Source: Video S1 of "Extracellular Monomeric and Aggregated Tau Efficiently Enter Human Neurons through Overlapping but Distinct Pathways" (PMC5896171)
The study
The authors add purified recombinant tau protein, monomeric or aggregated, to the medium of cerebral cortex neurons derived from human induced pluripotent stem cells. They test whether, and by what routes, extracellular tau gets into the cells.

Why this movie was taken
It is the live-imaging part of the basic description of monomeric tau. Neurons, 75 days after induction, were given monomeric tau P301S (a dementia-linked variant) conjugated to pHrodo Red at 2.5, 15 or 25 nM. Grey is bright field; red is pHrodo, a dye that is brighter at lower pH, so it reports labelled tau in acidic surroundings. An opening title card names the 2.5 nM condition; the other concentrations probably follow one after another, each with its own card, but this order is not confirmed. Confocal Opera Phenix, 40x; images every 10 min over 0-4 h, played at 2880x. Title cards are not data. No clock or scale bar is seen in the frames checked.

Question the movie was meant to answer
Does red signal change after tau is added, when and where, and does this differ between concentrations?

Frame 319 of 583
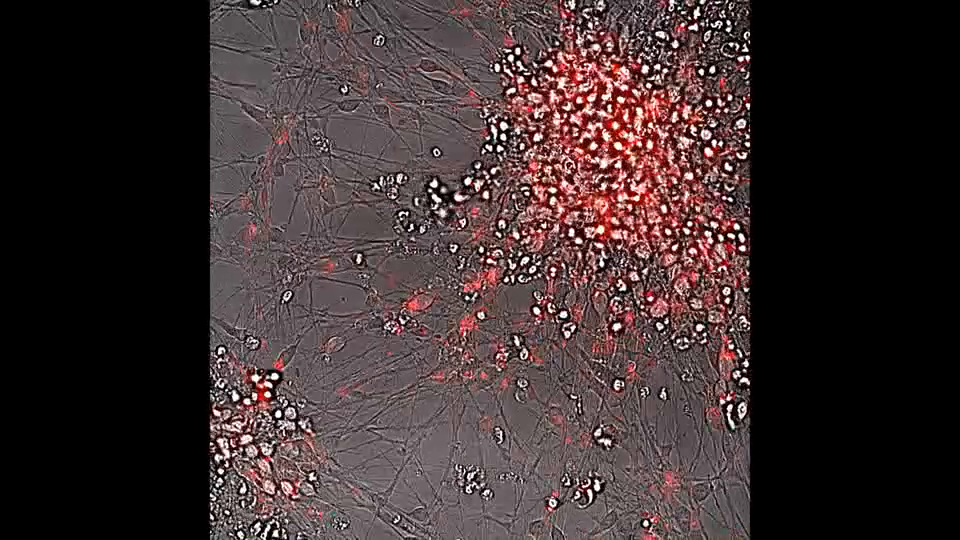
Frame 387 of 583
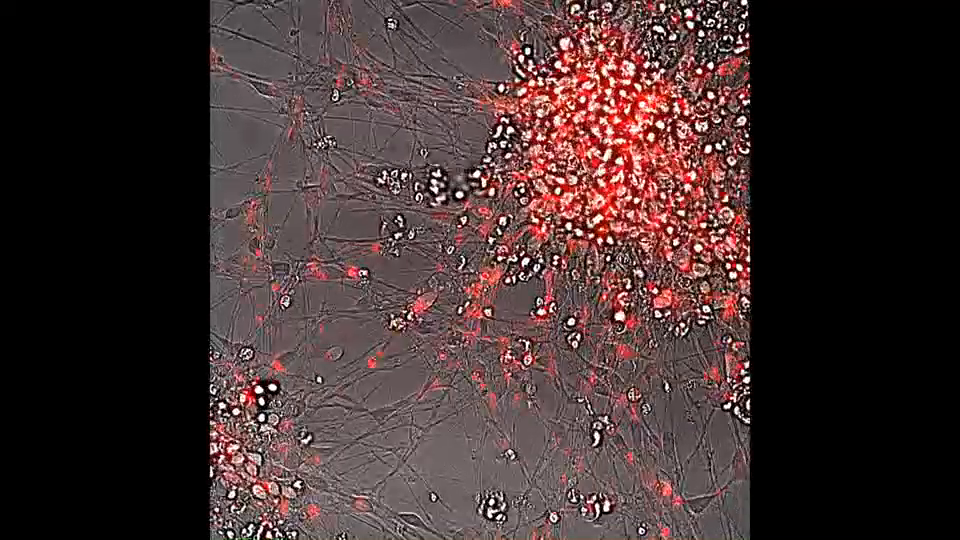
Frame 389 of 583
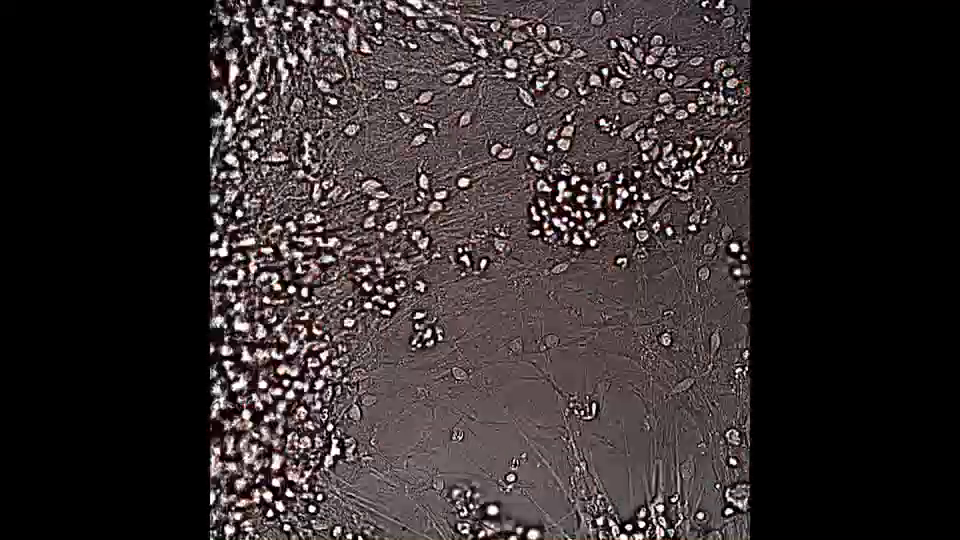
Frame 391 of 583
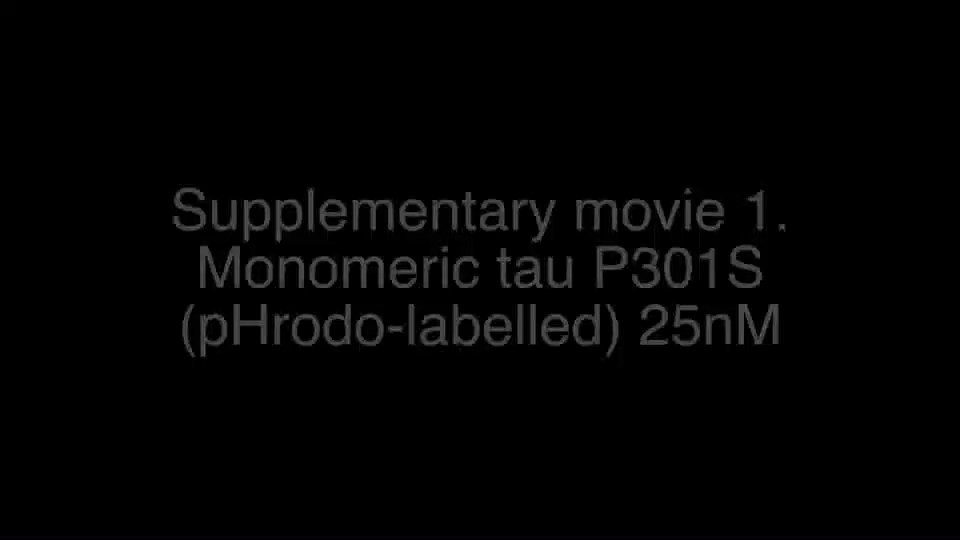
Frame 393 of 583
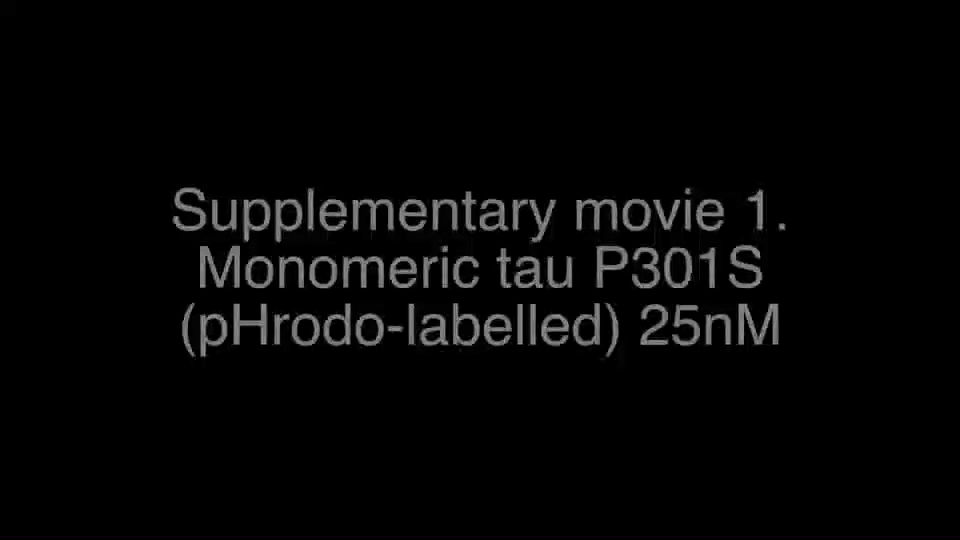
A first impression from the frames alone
Compact pHrodo hot spots form where flat patches meet single refractile bodies. Frames: at 319 a modest flat patch lies apart from a round body. By 333-349 the gap narrows, and by 349-387 a compact, much brighter spot sits against the body. Over about the same interval (319 to 333, roughly 20 min by playback speed) a bright spot appears beside a refractile oval body that had none. This local, quick brightening differs from the slow field-wide rise. Inference: a lysosome-rich cell may be contacting or engulfing a dying cell or debris, so some tau could arrive by phagocytosis of tau-coated material instead of endocytosis of free monomer. A cell rounding up beside its own lysosomes, or chance crawling, could look the same.

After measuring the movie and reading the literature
Sudden acidic tau spots beside two rounded cells
In human neurons given tau protein carrying a dye that glows in acid, two bright spots appear within 10-20 minutes beside two shiny rounded bodies; the spots are real, but the nearby red patch does not turn into one, no engulfment is seen, and what makes them appear cannot be settled from this movie.

The tests that would settle the cause, a z-stack, a membrane or cell-type marker, a viability dye and faster imaging, cannot be run on this movie. What follows concerns two events in one field.

Beside 2 of 2 named bodies a compact spot does appear abruptly. At the oval body it takes one 10-min step, at 150 min; at the round body a faint start at 160 min is complete by 180. Both fall on genuine new images and persist. They are unusual: of 40 sparse-field spots present at 180 min, only one had been below 40 half an hour earlier.

The described sequence is wrong in its main point. The flat patch does not become the spot; it stays with steady signal while a second object lights up. The gap narrows from about 28 to 20 px, then widens.

Engulfment is not seen. The oval's spot drifts away from its body; the round body and its spot swing about each other; neither body visibly fills with red, though white pixels could hide it.

I first favoured a loaded lysosome cluster moving into place. My own tests weakened that. Red summed within 60 px rises at both onsets, so nothing nearby in the plane was simply moved. There is no field-wide focus change. The plateau is not distinctive, since 20 of 40 ordinary spots share it. A local rise into the confocal plane remains possible, as do brightening in place, arrival from farther away, and uptake of debris. I keep the first at about 45% and debris uptake at about 15%.

Association with shiny bodies is undecided. Among persistence-checked sudden spots, 6 of 8 at 15 nM and 6 of 9 at 25 nM are close to one, but p is 0.15 and 0.08, and only 1 of 12 settings is below 0.05. Against my reading, all three late, high-contrast onsets at 15 nM are beside bodies; the one at 25 nM is not. Some counted bodies are plainly neuronal somata.

Video S2 cannot show onsets. The source paper reports acidic tau growing and collecting in cell bodies and plots field totals; Figs 1-6 single out no such spots. Astrocytes are known to take up tau-loaded corpses over days, while a screen in human neurons separates tau uptake from bead phagocytosis.

The spots are real; their cause is untested, and phagocytosis is not supported.

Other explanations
1. Brightening on the spot inside the cell: local acidification, lysosome clustering or the rounded cell deteriorating (about 20%). For: no in-plane donor; bright-field change before the round spot. Against: oval spot is offset from its body; no viability dye.
2. Phagocytosis or nibbling of tau-coated debris (about 15%). For: 2 of 2 abrupt onsets at contact; 3 of 3 late high-contrast onsets at 15 nM beside bodies; no in-plane donor. Against: bodies persist for an hour or more; the oval spot drifts away, about 12 to 19 px; no arriving phagocyte or visible red filling; a later screen in human neurons finds tau-uptake genes do not significantly overlap bead-phagocytosis genes, though that does not test a rare event.
3. Chance encounter with a mobile tau-loaded segment from over 60 px away (about 15%). For: apparent sudden spots on bare neurites, though those are at the last time point and unchecked for persistence. Against: the round spot stays coupled for 70 min.
4. Codec or display artefact (about 2-5%). Chroma is blocky, so shape and hue are untrustworthy; onsets fall on real image changes and persist.

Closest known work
Nearest: PMC5896171 (source, opened, passages): same movie; growing acidic puncta that collect in somata. Left over: two single-event onsets beside rounded bodies, cause unknown.
PMC12436637 (opened, passages): pHrodo-tau uptake in iPSC neurons on Opera Phenix; uptake genes not overlapping bead phagocytosis. No single events in the passages read.
PMC10276914 (opened, passages): human iPSC astrocytes engulf dead neurons and store tau. Differs: UV-killed, fibril-loaded neurons, added astrocytes, days.
PMC11686972 (opened, passages): endocytosis inhibitors on tau monomer and aggregate uptake; no phagocytosis or debris passage found.
PMC6161320 (title/opening only): microglia phagocytose living neurons with tau filaments; other cell type.
PMC9537123 (title/opening only): neural stem cells phagocytose apoptotic cells; no tau.

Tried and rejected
Patch compaction: rejected. Codec refresh as source of the oval spot: rejected. Whole-field focus jump: rejected. Sideways arrival from within 60 px: not supported, against my first reading. Plateau as evidence for pre-loading: dropped, 20 of 40 ordinary spots do the same. First detector setting suggested enrichment at bodies (5 of 12), but it missed the oval body; other settings disagree. It does find both named spots. Events at the last time point, including the three bare-neurite examples, cannot be checked for persistence. Red near bodies versus random mesh: 62% vs 26% over 80 at 15 nM, 10% vs 29% at 25 nM, both at t index 23; random mesh is a poor control because living somata collect tau. One script stopped on a formatting error after its first two tests; the rest was rerun.

